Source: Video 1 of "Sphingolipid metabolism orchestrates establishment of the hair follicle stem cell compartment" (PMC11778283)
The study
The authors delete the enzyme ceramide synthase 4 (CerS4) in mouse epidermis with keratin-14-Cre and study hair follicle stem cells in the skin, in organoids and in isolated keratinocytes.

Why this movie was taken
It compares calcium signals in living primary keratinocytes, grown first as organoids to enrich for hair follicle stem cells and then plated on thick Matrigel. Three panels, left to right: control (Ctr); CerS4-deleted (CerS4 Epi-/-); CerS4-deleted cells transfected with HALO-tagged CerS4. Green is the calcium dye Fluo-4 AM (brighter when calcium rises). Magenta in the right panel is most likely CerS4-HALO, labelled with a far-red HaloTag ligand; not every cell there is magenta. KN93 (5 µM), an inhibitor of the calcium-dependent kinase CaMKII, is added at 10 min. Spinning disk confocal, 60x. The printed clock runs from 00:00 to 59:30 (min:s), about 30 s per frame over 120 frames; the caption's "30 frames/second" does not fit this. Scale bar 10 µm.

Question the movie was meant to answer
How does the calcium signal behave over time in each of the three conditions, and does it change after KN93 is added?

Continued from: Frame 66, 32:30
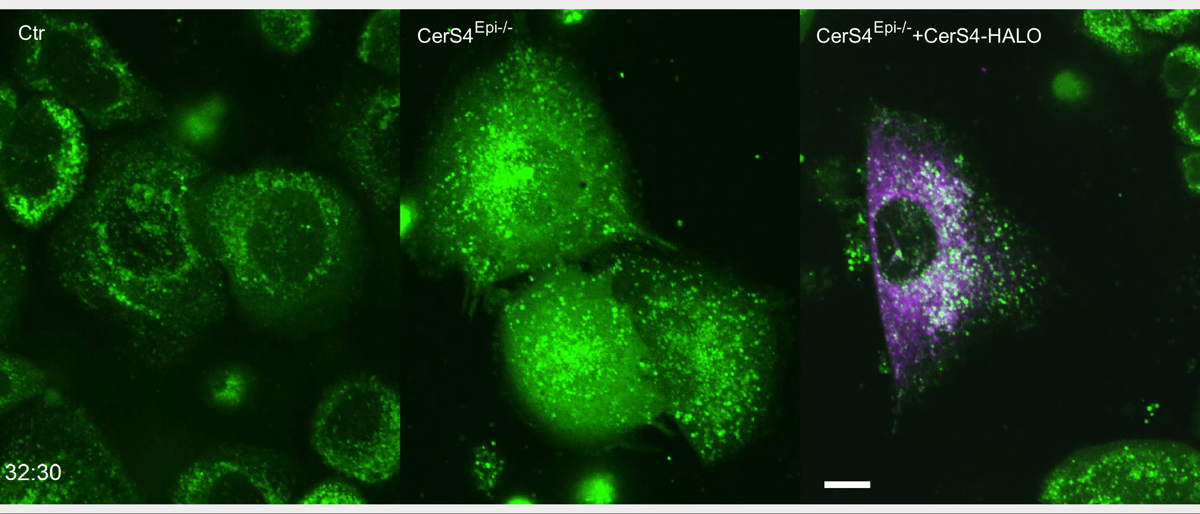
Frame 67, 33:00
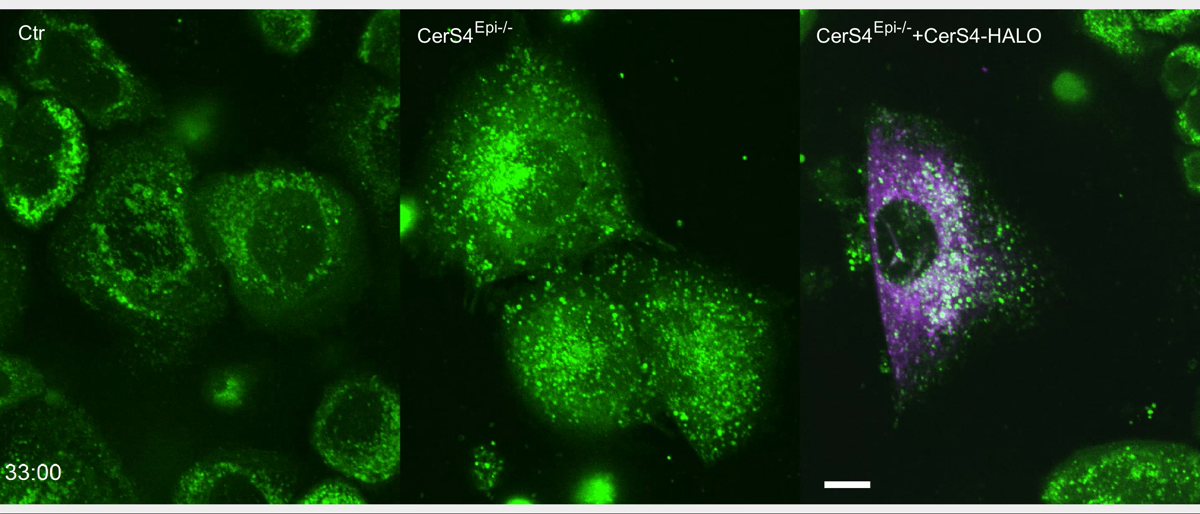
The left CerS4-deleted cell has ended its second surge in four minutes, and the upper cell has ended its smaller rise with it. Within 30 s the left cell's edge-to-edge Fluo-4 glow falls to puncta over a dim cytoplasm, and its smooth upper lobe and sharp border with the right cell fade from view. The upper cell's dim nuclear area shows again. The right cell, which did not join at 32:30, shows no clear delayed surge, so the signal did not visibly pass on to it.

This left cell's surges at 10:30, 29:00 and 32:30 were each gone by the next sample. Release probably shuts off, perhaps through calcium feedback on IP3 receptors, while pumps clear the cytosol. If KN93 is working, that shut-off does not visibly depend on CaMKII activity, although 30 s sampling would hide a modest slowing. Control cells and the CerS4-HALO cell stay low.

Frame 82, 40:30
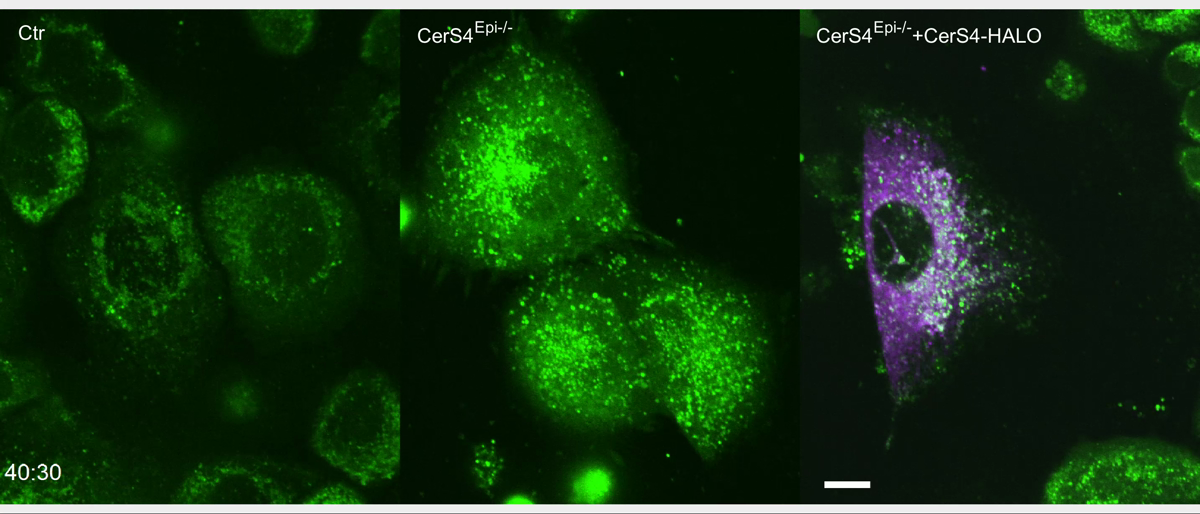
The cells enter another calcium-quiet stretch, with no cell-wide surge evident in any condition between 33:00 and 40:30, though a brief one could have been missed. The left CerS4-deleted cell of the pair, which fired twice within four minutes, has therefore not settled into regular oscillation. Its firing looks more like irregular bursts, perhaps set by an intermittent trigger. Since deleted cells were also quiet before the 29:00 surge, this lull is no evidence of late CaMKII inhibition by KN93. Their diffuse signal does not sink during it; it creeps up by about a tenth.

The left control cell slowly draws its puncta from the periphery into a tighter ring around the nucleus, probably by inward, dynein-driven transport as the cell contracts. Fluo-4 fades in both central control cells, but their puncta blur to the same degree, so focal drift explains this better than falling calcium or dye loss.

The upper deleted cell pulls in its lower margin, mostly between 36:00 and 39:00. The fine processes at its old corner fade, and others project from the new margin by 40:30; these may be retraction fibres left behind or fresh actin-based protrusions. The CerS4-HALO cell stays punctate around a dark nucleus.

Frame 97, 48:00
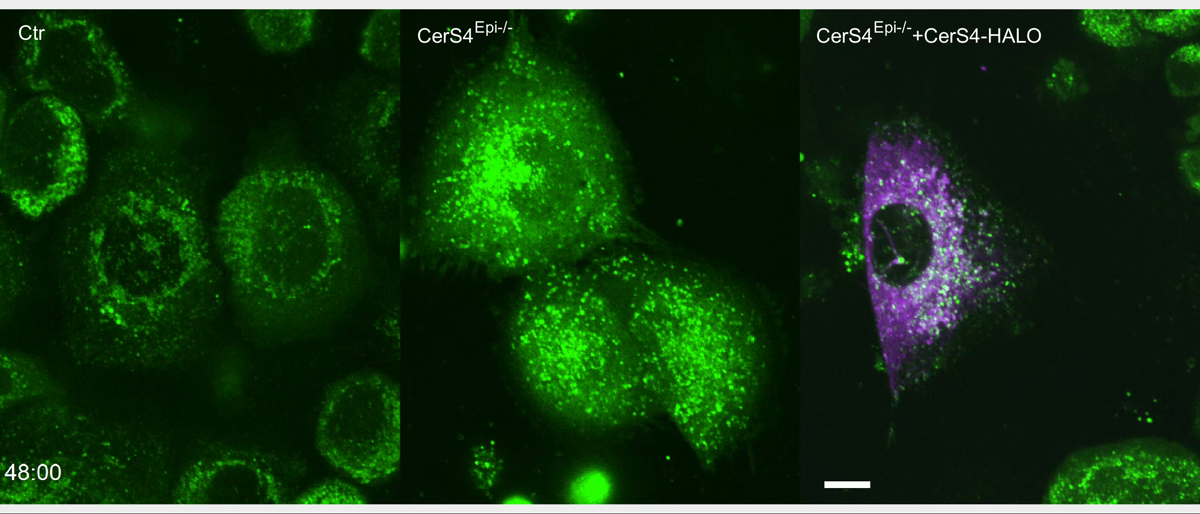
The cells show no diffuse Fluo-4 surge in any condition, and the last one in the deleted cells was at 32:30. A lull of about 15 min could mean KN93 is eventually damping release, but a similar gap preceded the 29:00 surge, and brief spikes may be missed. The upper CerS4-deleted cell nevertheless gains a further tenth or so of diffuse signal while the CerS4-HALO cell gains none, so its calcium, its dye load or both are still drifting up.

Cell edges keep moving without a visible calcium rise. The upper deleted cell pushes fine processes from its lower margin, longest at 45:30, then shortens or absorbs them by 48:00 as that margin advances slightly. Their tips move outward while the margin stays nearly still, which favours actin-based filopodia over retraction fibres. They may be testing the Matrigel for adhesion.

The right control cell gradually draws in the side facing its neighbour, by about 4 µm over the whole interval, probably by local contraction or loss of contact. Control Fluo-4 and puncta sharpen again together between 41:00 and 44:00, so the earlier fading was mainly focus, not dye loss. The CerS4-HALO cell keeps its dark nucleus while its puncta rearrange, so organelle transport continues.

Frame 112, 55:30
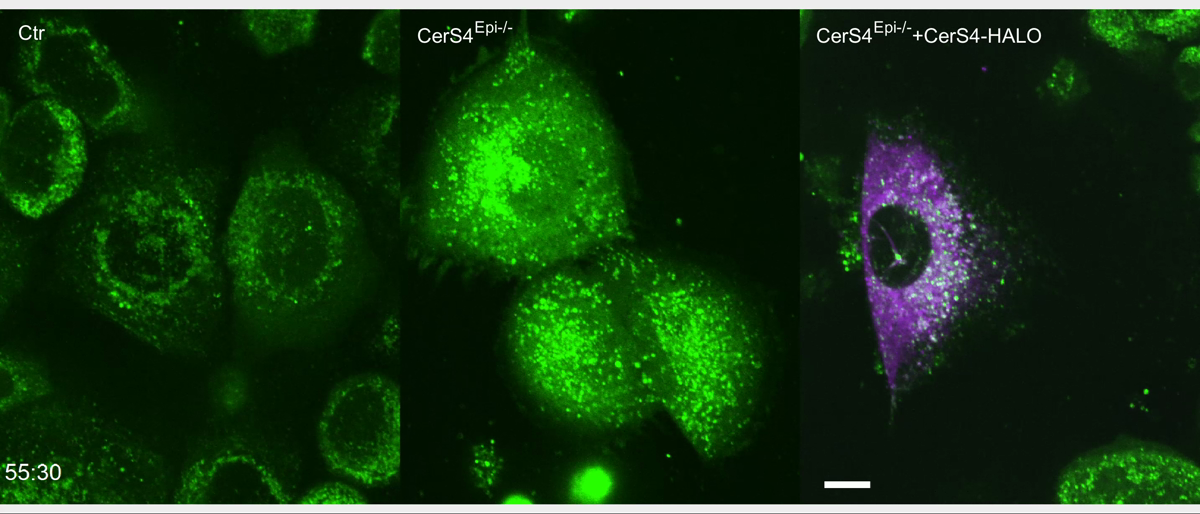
The cells still fire no diffuse Fluo-4 surge in any condition, and the CerS4-deleted cells have now gone about 23 min without one, longer than the lull before 29:00. Late damping of release by KN93 is more plausible than before, but falling store content or chance would look the same, and brief spikes may be missed. Simple dye loss is less likely, because the deleted cells' diffuse signal keeps climbing, by another tenth or so in the upper and left cells, while that of the CerS4-HALO cell stays low. A quiet cell is therefore not a cell with falling signal here.

The upper deleted cell withdraws the thin processes reaching from its lower corner toward the pair, which shorten by 52:00 and are nearly gone by 55:30, while short spikes persist along its lower margin. Actin-based protrusion and retraction probably continue without a visible calcium rise.

In the CerS4-HALO cell, a fine branched thread crosses the dark nucleus and ends at a bright Fluo-4 spot. The thread carries CerS4-HALO, as expected for an infolding of the nuclear envelope that brings ER membrane inward. Its nucleus does not fill with Fluo-4 again, and its puncta keep rearranging.

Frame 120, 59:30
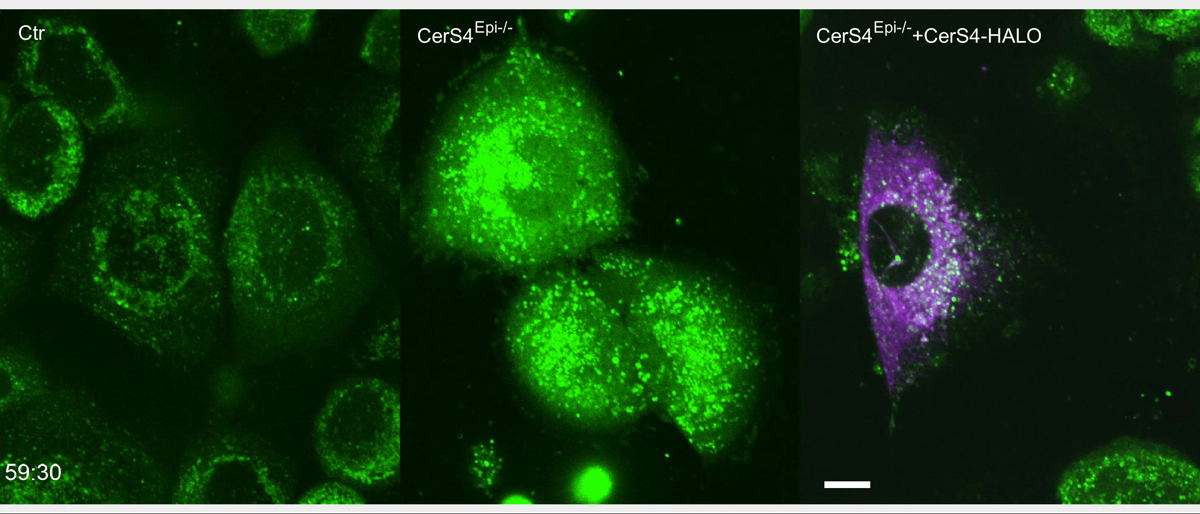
The cells end the movie without a further surge. No condition shows a cell-wide Fluo-4 transient, and none has been evident in the deleted cells for 27 min. All three deleted cells still brighten slightly together at 59:00–59:30, the top of a slow climb that has raised their diffuse signal by about three quarters over the hour, while control and CerS4-HALO cells dim slightly. Small bodies beside the deleted cells change little, so lamp drift cannot explain it; rising resting calcium is possible, but the puncta brighten too, so continued dye trapping or thickening fits as well. The upper cell's lower-left spikes shorten as actin protrusions are probably withdrawn, and puncta in the pair regroup near the top of the shared border, so organelle movement continues nearly 50 min into KN93.

Over the hour, the deleted cells fired repeated irregular transients before and after KN93, the CerS4-HALO cell fired two, both after it, and the central control cells showed none. This fits CerS4 restraining calcium release, but rescue is not convincing and few cells were followed. KN93 did not block surges acutely. The late silence could be slow damping, but without untreated cells, store depletion or chance remain possible.

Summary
Keratinocytes keep cytosolic calcium low by pumping it into the ER and out of the cell; release from stores or entry through channels raises it briefly. CerS4-deleted cells showed this cycle repeatedly. Before KN93, the touching pair gave separate diffuse Fluo-4 rises (left cell at 00:00, right at 02:30, and a weaker right-cell rise at 09:00–09:30). Around the addition at 10:00, the upper cell rose modestly (10:00–10:30) and the left cell surged at 10:30; both recovered by 11:00. All three surged at 29:00 and fell by 29:30; the left cell and, more weakly, the upper cell rose again at 32:30 and fell by 33:00. The CerS4-HALO cell surged twice, strongly at 11:30 and more weakly at 21:00; the central control cells showed no surge. Beneath these events the deleted cells' diffuse signal climbed by about three quarters over the hour, while control and CerS4-HALO signals fell slightly. Puncta, probably dye-loaded organelles, persisted and rearranged throughout. Cells in all three conditions pulled in edges, and most shape changes came without a visible large calcium rise.

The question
The movie answers partly. Deleted cells fire irregular, short surges (00:00, 02:30, 10:30, 29:00, 32:30); the central control cells stay low; the CerS4-HALO cell fires twice (11:30, 21:00). This fits CerS4 restraining calcium activity, but rescue is not convincing: the one rescued cell fires about as often after KN93 as an individual deleted cell, with only smaller peaks on display. Only three deleted cells and one rescued cell were followed closely. KN93 does not block surges acutely: deleted and CerS4-HALO cells fired within 90 s of addition, and the largest surge came 19 min after it. Whether the addition provoked those early events is open, because the control cells did not respond. The surge-free stretch from 33:00 to 59:30 could be slow CaMKII inhibition, store depletion or chance; loss of dye is unlikely in the deleted cells, whose signal rose. A drug effect needs untreated cells, a longer baseline and the inactive analogue KN92.

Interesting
1. The upper and left deleted cells rose together at 10:30, 29:00 and 32:30, yet the right cell joined clearly only at 29:00. Intermittent ATP signalling, uneven gap-junction coupling or a mechanical trigger could explain this. Clustered firing also occurs in the basal layer of normal mouse skin, where about a third of calcium events involve neighbours and most of the rest are single-cell (PMC10140546), so the synchrony itself need not come from CerS4 loss. The pattern is clear, the mechanism uncertain; faster imaging with apyrase or gap-junction blockers would test it.

2. Deleted cells cleared even the 29:00 surge within 30 s, so excess triggering may matter more than failed pumping. Their slow rise in diffuse signal, however, could be creeping resting calcium, or continued dye trapping, since puncta brightened too. Confidence is moderate for the first point and low for the second; a ratiometric dye, ER calcium sensors and second-scale decay measurements would help.

3. A fine branched thread that carries CerS4-HALO crosses the rescued cell's dark nucleus (33:00, 59:30), perhaps a nuclear-envelope infolding that brings ER membrane inward. In other cells such invaginations hold calcium and IP3 receptors and can release it into the nucleus (PMC9243388), and this nucleus did fill with Fluo-4 at 11:30 and 21:00. Confidence is low that the thread contributes, with one cell and one focal plane; z-stacks with lamin and ER markers, plus a nuclear calcium sensor, would test it.

